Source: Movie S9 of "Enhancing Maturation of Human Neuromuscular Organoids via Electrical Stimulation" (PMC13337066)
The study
The authors grow organoids containing spinal cord neurons and skeletal muscle from human induced pluripotent stem cells, give some of them electrical pulse training, and compare their structure and movement with untrained controls.

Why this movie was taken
It is one of a set comparing untrained, early-trained and late-trained organoids at day 60. This one is early-trained: 0.5 Hz, 10 V, 10 ms pulses for 30 min every other day, from day 30 to day 40. No pulses are described during the recording. The line is most likely WTC-11 with GFP-tagged titin, but this view appears to be transmitted light, with no fluorescent marker shown. By the methods, one organoid sits in about 50 µl of medium to limit drift, and the field shows part of its outer edge, filling about half the frame; the rest is medium. Recordings lasted 10 min at about 0.096 s per frame; whether this file is cut or sped up is not stated. Scale bar 50 µm.

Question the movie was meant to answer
Does the organoid border move without stimulation, and if so how far, how often and in what pattern?

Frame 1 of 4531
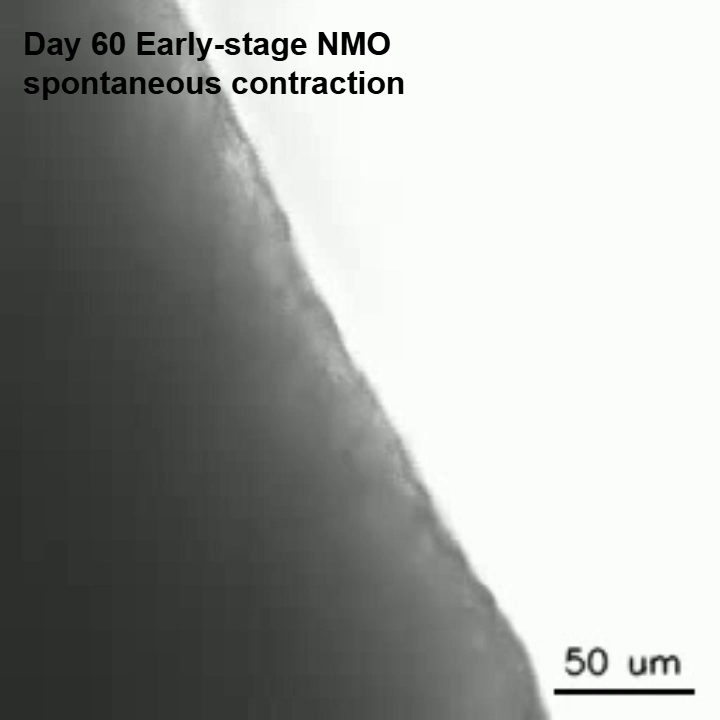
This day-60 organoid combines spinal cord neurons and skeletal muscle derived from the same human stem cells. In neuromuscular organoids generally, motor neurons release acetylcholine onto muscle fibres, the fibres depolarise, calcium leaves the sarcoplasmic reticulum, and sarcomeres shorten; reuptake of calcium lets them relax. Because the fibres are embedded in shared matrix and neighbouring cells, their shortening can tug on the surface, so the border serves as a mechanical readout of activity deeper inside. Immature fibres can also fire on their own, so border movement alone would not prove that neurons drive it.

This organoid was paced from day 30 to 40 and then left about 20 days, so any twitching now would reflect lasting tissue properties, such as fibre maturity or innervation, rather than a response to pulses.

At the start, the tissue presents a continuous, gently undulating margin with no breaks or shed cells. Its interior is too thick to pass much light, and only a thin rim shows mottled cellular texture; neurons and fibres cannot be told apart here. One frame cannot say whether the muscle is relaxed or mid-contraction, so this border position is only a reference. Fast, recoiling displacement would suggest contraction, whereas slow one-way movement would suggest drift.

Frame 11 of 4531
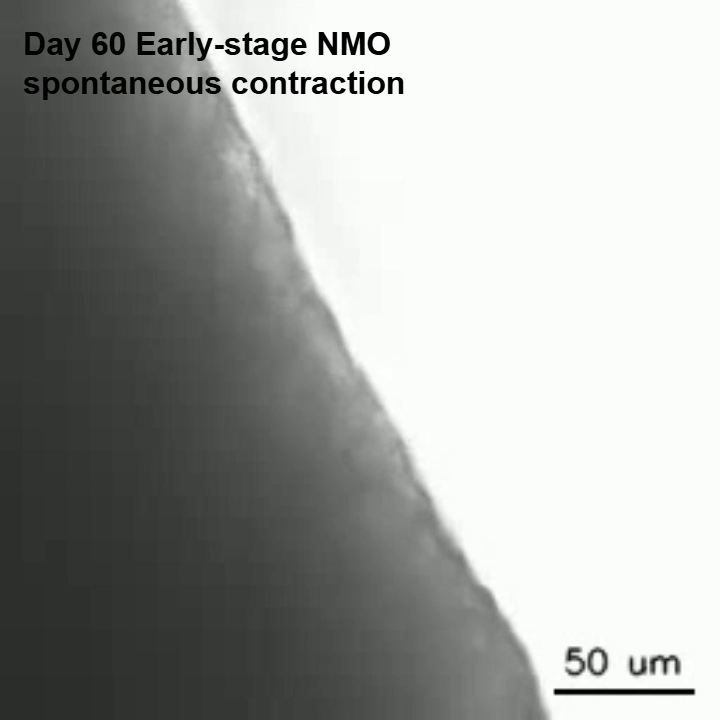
The muscle produced no clear contraction at the surface over this interval, about one second if frames keep the recorded spacing. The margin keeps its course and undulations, and the mottled cells of the rim keep their places relative to it. The slight differences along the upper edge are too small and blurred by compression to count as a twitch.

In engineered human muscle, a single twitch generally rises and relaxes within a fraction of a second, so a strong, coordinated one would probably have shown here as an inward or outward pull with recoil. The fibres coupled to this stretch of border are therefore probably between contractions, or too few are active together to deform the tissue around them. Weak or deep shortening could still be lost before it reaches the edge. So short a quiet spell says nothing yet about contraction rate, or about whether motor neurons are silent.

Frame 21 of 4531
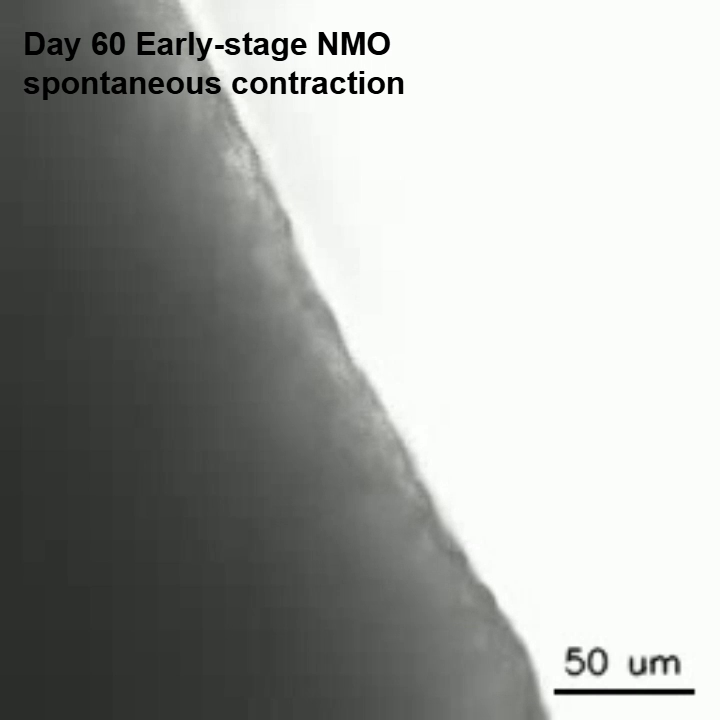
The organoid again shows no resolvable contraction. Its margin keeps the same course and the larger undulations stay in place. The rim cells look slightly smoother along the middle of the border, but they do not shift together inward or along the edge, and compression can alter such faint texture, so this is not evidence of fibre shortening.

The muscle near this surface therefore appears to have returned to, or stayed at, the same resting length, with no sign of sustained tone building up. The margin may have edged outward by about half a micrometre, too little to tell creep of the organoid from jitter. If frames keep the recorded spacing, about two seconds have passed, roughly one cycle of the old 0.5 Hz training. That is too short to tell whether the tissue has any rhythm of its own.

The earlier note was too confident that a strong twitch would have shown: one that shortened and fully relaxed between the compared moments could be missed.

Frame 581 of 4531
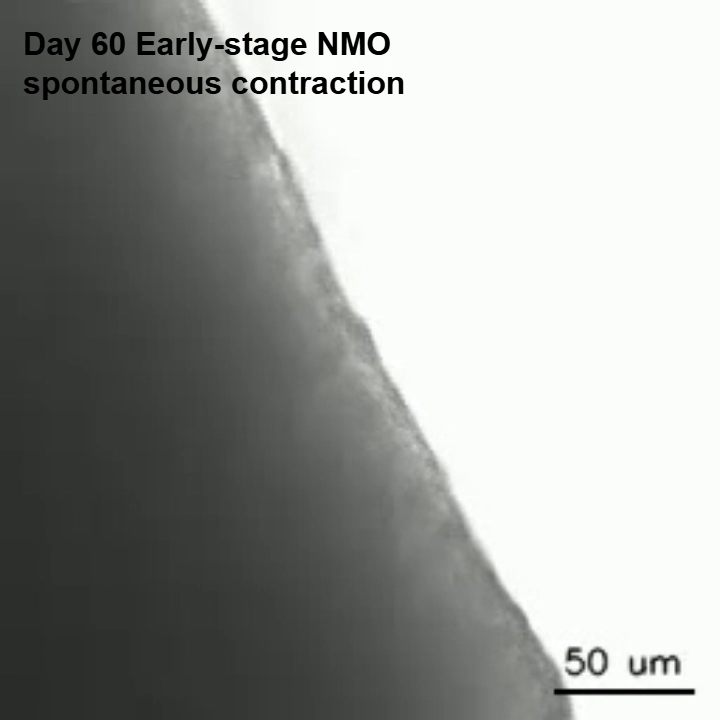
The organoid is probably drifting, slowly rolling or settling in its medium rather than contracting. Its whole visible margin has advanced outward by roughly 5 to 10 µm over about 54 s if frames keep the recorded spacing, smoothly and without recoil, slowing from about 0.2 to 0.1 µm per second. The mottled rim moves with the border, as expected if the tissue shifts as a body. Some of the surface outline also changes: a low bulge becomes clearer along the upper middle while undulations farther down flatten. A slight roll would bring different cells into silhouette and could explain this, though a focus change could contribute.

Skeletal twitches shorten and relax far faster; in engineered human muscle a twitch peaks in about 0.1 s (PMC9745484). This creep is therefore not one. Slow release of muscle tone, or swelling, could also push the edge outward, and with no opposite border or fixed landmark they cannot be excluded. Very brief twitches could still have passed unseen. The creep was fastest at the start, so it was probably already under way in the first two seconds, when it was too small to recognise.

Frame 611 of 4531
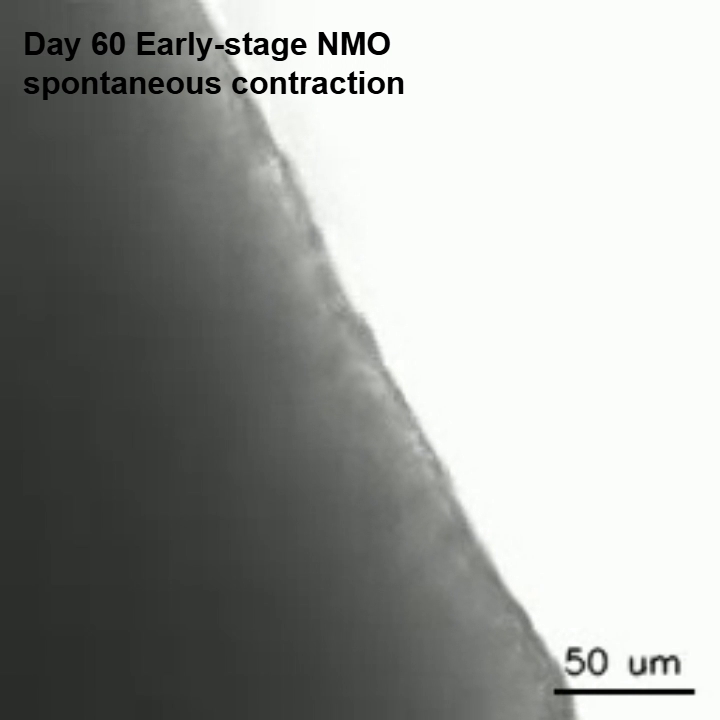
The organoid's border wobbles briefly rather than producing a clear twitch. The whole margin dips inward by up to 1 µm, then the lower part swings outward by about 2 µm while the upper part moves inward by about 1.5 µm. Both return within about another second, leaving the edge some 0.7 to 1 µm farther out after some 3 s (if frames keep the recorded spacing), barely more than the slow creep would add. The bumps on the surface keep their order and the nearby rim moves with them, so the border pivots as a piece.

A few fibres shortening deeper in the tissue could tilt the rim like this, but so could the loose organoid rocking in its drop of medium. A local pull toward one spot would favour muscle, and none is resolved. The movement reverses itself, so the earlier picture of one-way creep without recoil does not describe every moment; it neither reveals a rhythm nor shows that motor neurons are involved.

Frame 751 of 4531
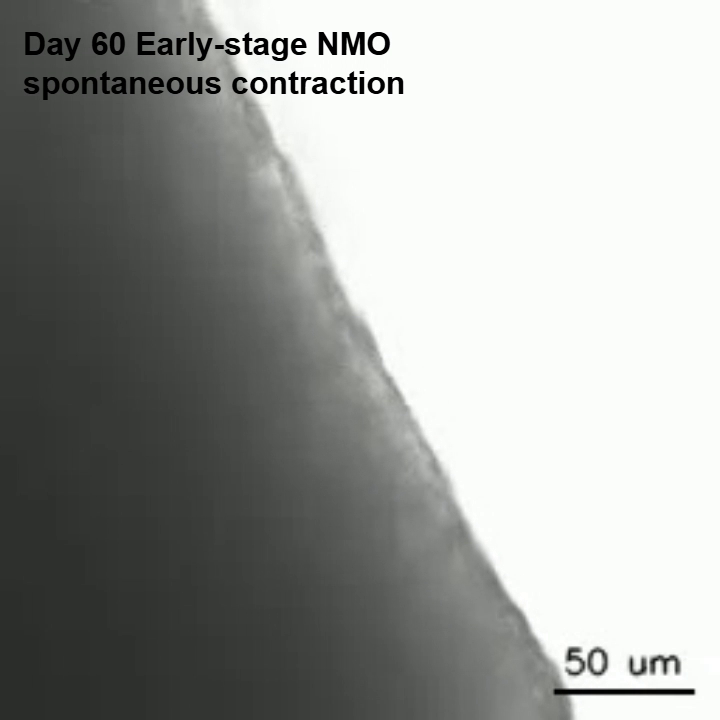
The organoid keeps creeping outward for most of this interval, and in the last half second its border turns inward. Over about 13 s (if frames keep the recorded spacing) the margin advances by roughly 2 µm, at about the 0.1 µm per second seen before. It then slips back by about as much at the very end, leaving it close to where it began. The notch on the upper border and the larger bumps below it persist, so much the same cells probably remain in silhouette. Rim texture softens and sharpens without the cells converging on one spot, which fits compression or slight focus change better than fibre shortening.

The even pace fits slow drift or settling of the loose organoid, and does not separate it from swelling or fading muscle tone. The final inward slip is small and resembles the wobble of the previous interval. It could be another rocking movement, or fibres elsewhere beginning to shorten and drag this rim. Very brief twitches could be missed, so neither muscle quiescence nor a lack of motor neuron activity can be concluded.

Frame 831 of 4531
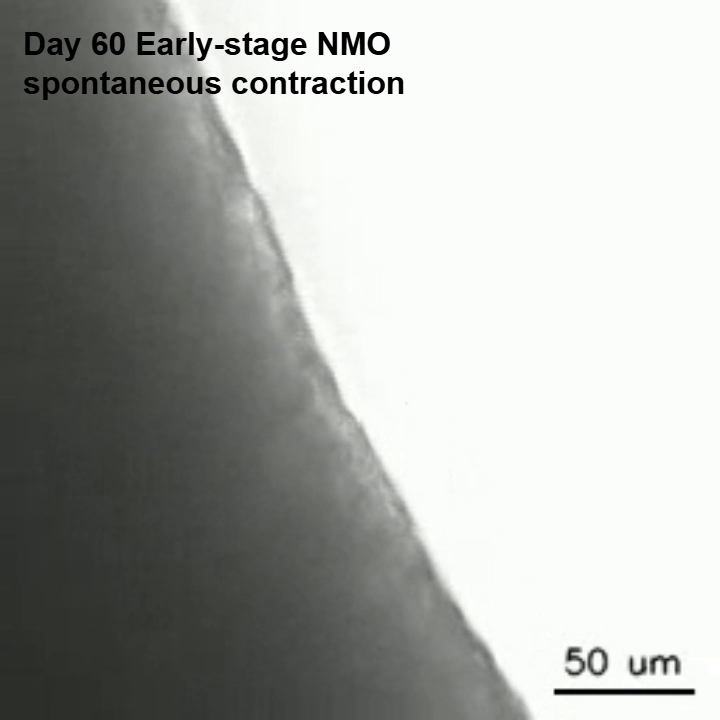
The organoid's muscle has very probably just contracted strongly, and it is now relaxing. The border shifts inward by about 5 µm over the first second, then is pulled in much farther, most of it in under a second, to about 80 to 85 µm from where it stood (if frames keep the recorded spacing). It bows into a concave curve and slides some 14 µm along its own length. It stays near this position for about a second, then returns over about 5 s, fast at first and then slower, straightening but ending still nearly 20 µm short.

Many fibres probably shortened together, pulling the surrounding matrix and rim. The small shift just before the jump is probably the first part of the same contraction. The bend means the tissue deformed, although the whole loose organoid may also have been displaced. Half of the return takes about 2.6 s, whereas a twitch in engineered human muscle half-relaxes in 0.1 to 0.2 s (PMC9745484), so it may reflect a burst of firing, slow calcium reuptake in immature fibres, or viscoelastic recoil. Motor neurons could have synchronised the fibres, but this movie does not test that.

Part of the earlier outward creep could also be the tail of an unseen contraction.

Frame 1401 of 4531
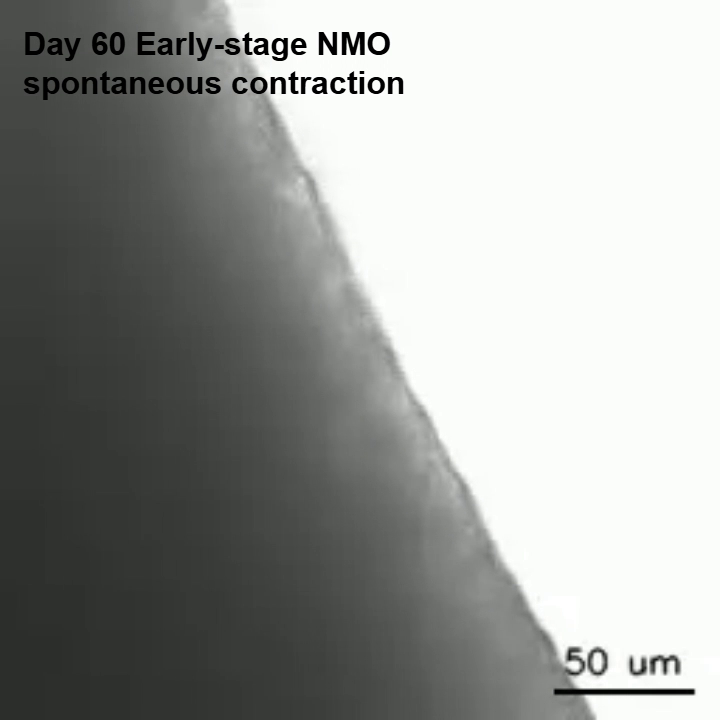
The organoid is completing a slow, decelerating recovery from its strong contraction. Its border advances outward by about 23 µm over 55 s (if frames keep the recorded spacing), more than half of it in the first 9 s and only about 1.5 µm in the last 9 s. It regains its pre-contraction position after some 40 s and passes it by about 3 µm.

A tail this long is difficult to explain by calcium reuptake alone, which usually takes a second or less in skeletal muscle. Viscoelastic recoil of matrix and cells, with fluid seeping back into compressed tissue, is more likely, possibly with fading muscle tone. Yet the upper, middle and lower margin advance by similar amounts, so the displaced organoid may also be settling back as a body. The slow creep seen before the contraction has probably also continued underneath, because elastic recoil alone would not carry the border past its old position.

The steady advance argues against another contraction of that size, which would probably have left the border set back, but small twitches could be missed. The opening creep also slowed with time, so it too could include the tail of an unseen contraction.

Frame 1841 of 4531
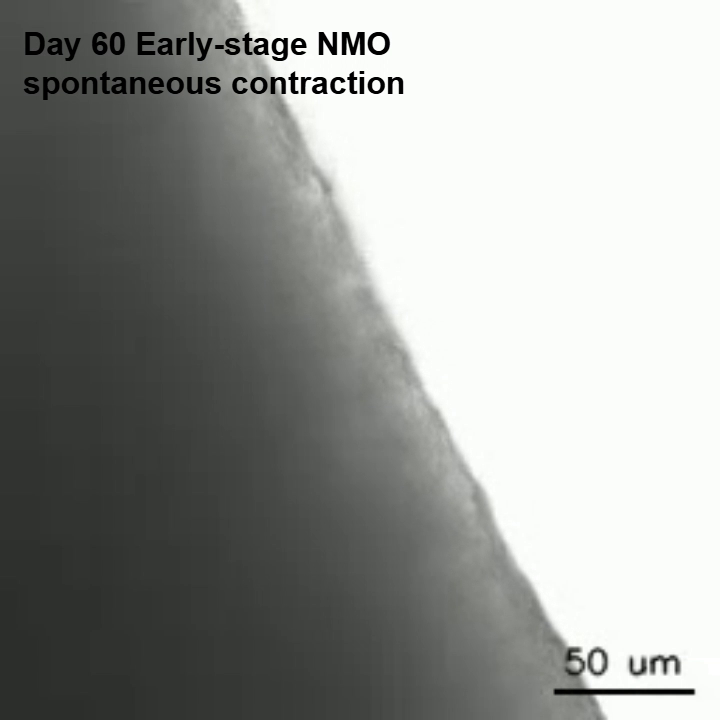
The organoid keeps creeping outward slowly, and its muscle shows no second large contraction. The margin advances by about 4 µm over 42 s (if frames keep the recorded spacing), smoothly and without recoil. The upper, middle and lower border advance almost equally while the rim slides some 2 to 3 µm along its own length, so the tissue shifts nearly as one piece.

The average pace, roughly 0.1 µm per second, is a little slower than at the end of the recovery and carries the border about 6 µm past its pre-contraction position. Elastic rebound alone should level off near the resting shape, so slow drift or settling of the loose organoid is more likely, although a long viscoelastic tail or fading muscle tone remains possible. The similar pace of the early creep weakens my suggestion that it was the tail of an unseen contraction.

The last strong contraction left the border set back for tens of seconds, and no such setback appears here; brief twitches could be missed. Large events therefore appear infrequent, far slower than the former 0.5 Hz training.

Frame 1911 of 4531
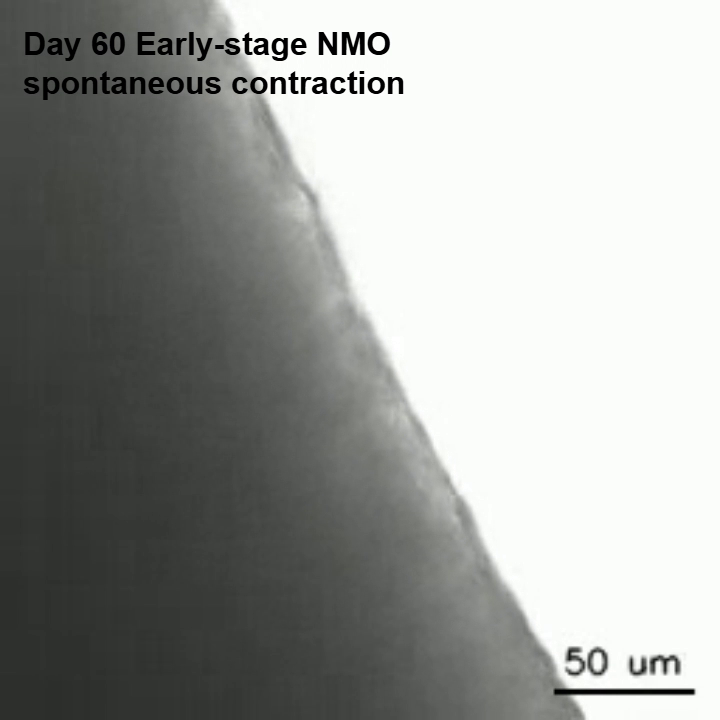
The organoid's muscle has very probably made a second strong contraction and is now relaxing. The border shifts inward by about 8 µm, then within the next second is pulled to about 70 µm from its resting place. It mostly returns over the next 4 to 5 s, slowing as it goes and ending about 8 µm short (if frames keep the recorded spacing). As before, this fits a burst of fibre shortening followed by viscoelastic recoil, and the first inward shift is probably the start of the shortening itself.

The surface also slides along its own length: recognisable bumps travel diagonally and return, keeping nearly the same spacing while the margin bows inward. This rim is therefore probably carried by shortening deeper or elsewhere, with whole-organoid displacement contributing.

The two events lie about 104 s apart and share the same form, suggesting a recurring synchronous burst, though one interval cannot establish a rhythm. The second is somewhat smaller and recovers sooner, half of it within about 1.4 s against 2.6 s before. Motor neuron networks or spontaneously active muscle could each time it. The similar return also makes the tail of an unseen contraction more plausible for the opening creep than my last note allowed.

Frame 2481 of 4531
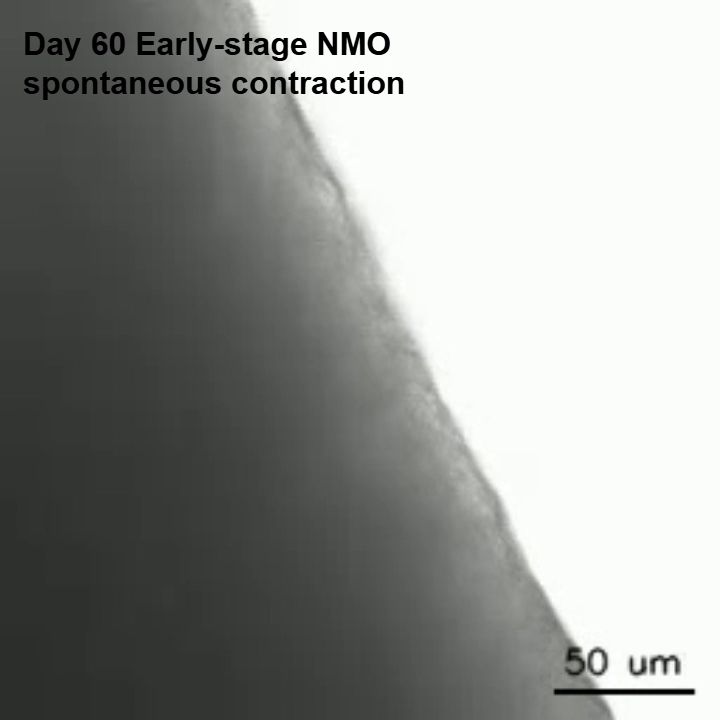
The organoid is again in slow recovery after its burst, with no sign of a third large contraction. The border advances about 10 to 12 µm over 55 s (if frames keep the recorded spacing), roughly half of it in the first 9 s, then creeps at about 0.1 µm per second. The larger surface bumps travel outward with it, so much the same cells stay at the edge.

This repeats the pattern after the first contraction, which favours viscoelastic tissue recoil for the early part. The late creep carries the border a few micrometres beyond where it stood before the second burst, as it did after the first. Purely elastic recovery would not overshoot, so slow drift or rolling probably adds to it; clearer rim texture and a softened step on the lower margin could reflect a slight roll or focus change.

The quiet fits the earlier interval of about 100 s but cannot confirm a rhythm.

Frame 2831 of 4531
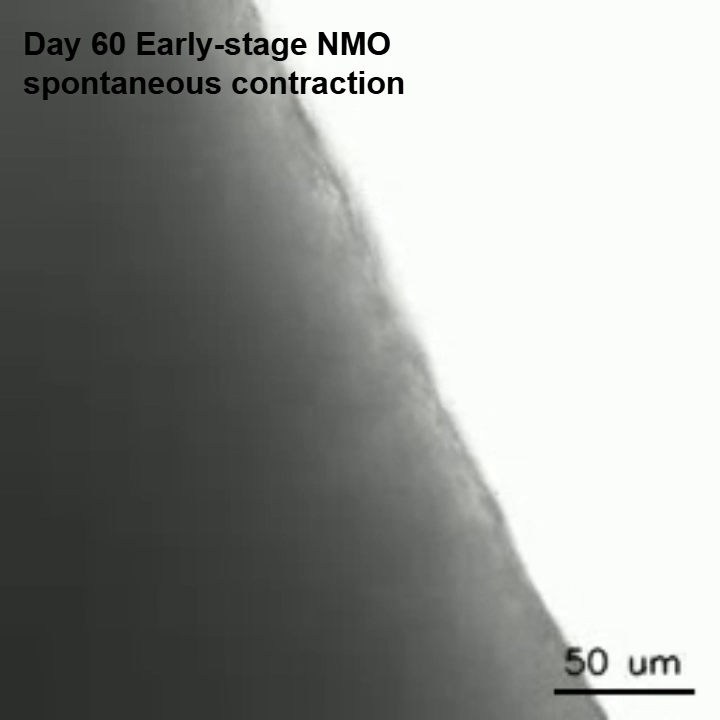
The organoid first finishes its slow outward creep, then its lower border abruptly reverses, which may be the start of a third contraction. For about 33 s (if frames keep the recorded spacing) the margin advances only about 2.5 µm and levels off, with no visible burst. Then, within the last half second or so, the lower margin retreats by roughly 3 to 5 µm. The upper margin retreats by only about 1 µm, so the tissue bends or pivots.

The reversal exceeds the preceding jitter and resembles the small inward shifts just before the first two large recoils, which also lasted about a second. It comes about 94 s after the second burst, close to the previous interval. Muscle elsewhere in the organoid is therefore probably beginning to shorten and drag this rim, and the lower border seems to feel it first. A small independent twitch or a roll of the loose organoid would look similar so far; a large retreat next would settle it. Whether motor neurons or the muscle itself start it remains untested.

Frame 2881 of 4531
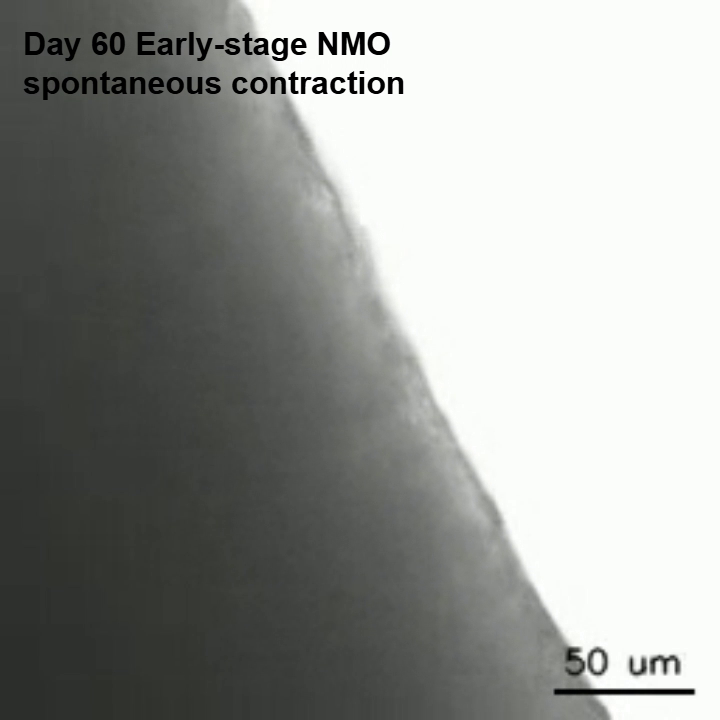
The organoid's muscle has very probably made a third strong contraction and is relaxing. The border retreats some 40 µm within about 0.8 s (if frames keep the recorded spacing), to about 45 µm inside its resting place, then rebounds quickly, slowing over about 4 s. The true peak may fall between the moments compared, so it need not be weaker than the earlier two. The upper and lower margin both end about 5 µm short of where they rested before the burst, so the border recovers evenly.

The most prominent bump slides diagonally inward and along the edge, then returns with its neighbours, again suggesting a rim carried by shortening elsewhere. The inward shift just before the jump was therefore probably the first part of this contraction, felt earlier by the lower border than by the upper.

This burst follows the second by about 95 s, making two similar intervals. That strengthens the case for a slow recurring rhythm, but whether motor neuron circuits or muscle cells set it remains untested.

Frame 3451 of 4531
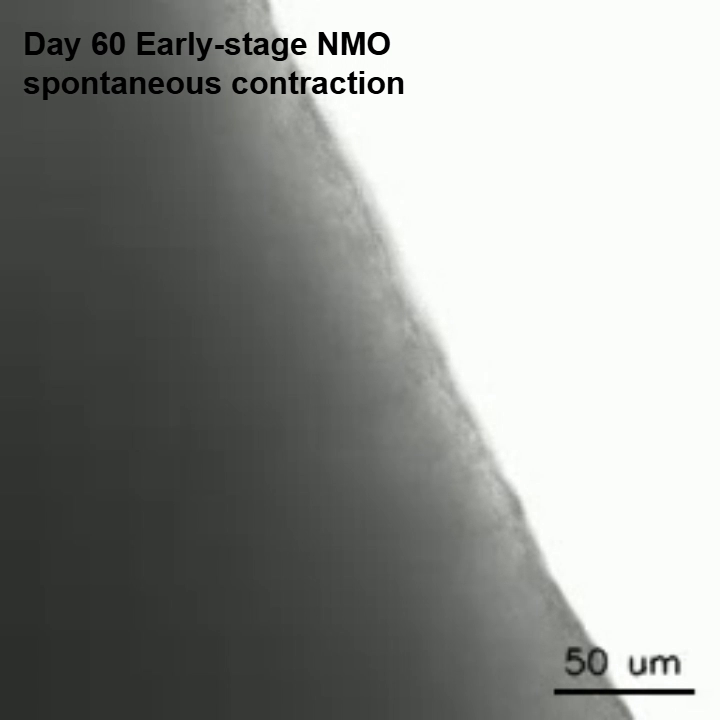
The organoid is in its third slow recovery, with no sign of a fourth large contraction. The border advances outward by about 8 to 10 µm over 55 s (if frames keep the recorded spacing), roughly half of it in the first 9 s, then creeps at about 0.1 µm per second. The most prominent bump moves outward with its neighbours and keeps its shape, so much the same cells stay in silhouette.

This closely repeats the second recovery. The fast early part fits tissue and matrix springing back once the fibres stop pulling. The border again ends a few micrometres beyond its pre-burst position, so the loose organoid is probably also drifting slowly, as elastic recoil alone would not overshoot.

The quiet agrees with the slow rhythm but is a weak test, because only about a minute has passed since the third burst. A fourth near 95 s would support it. Brief twitches between these samples, about 9 s apart, could be missed.

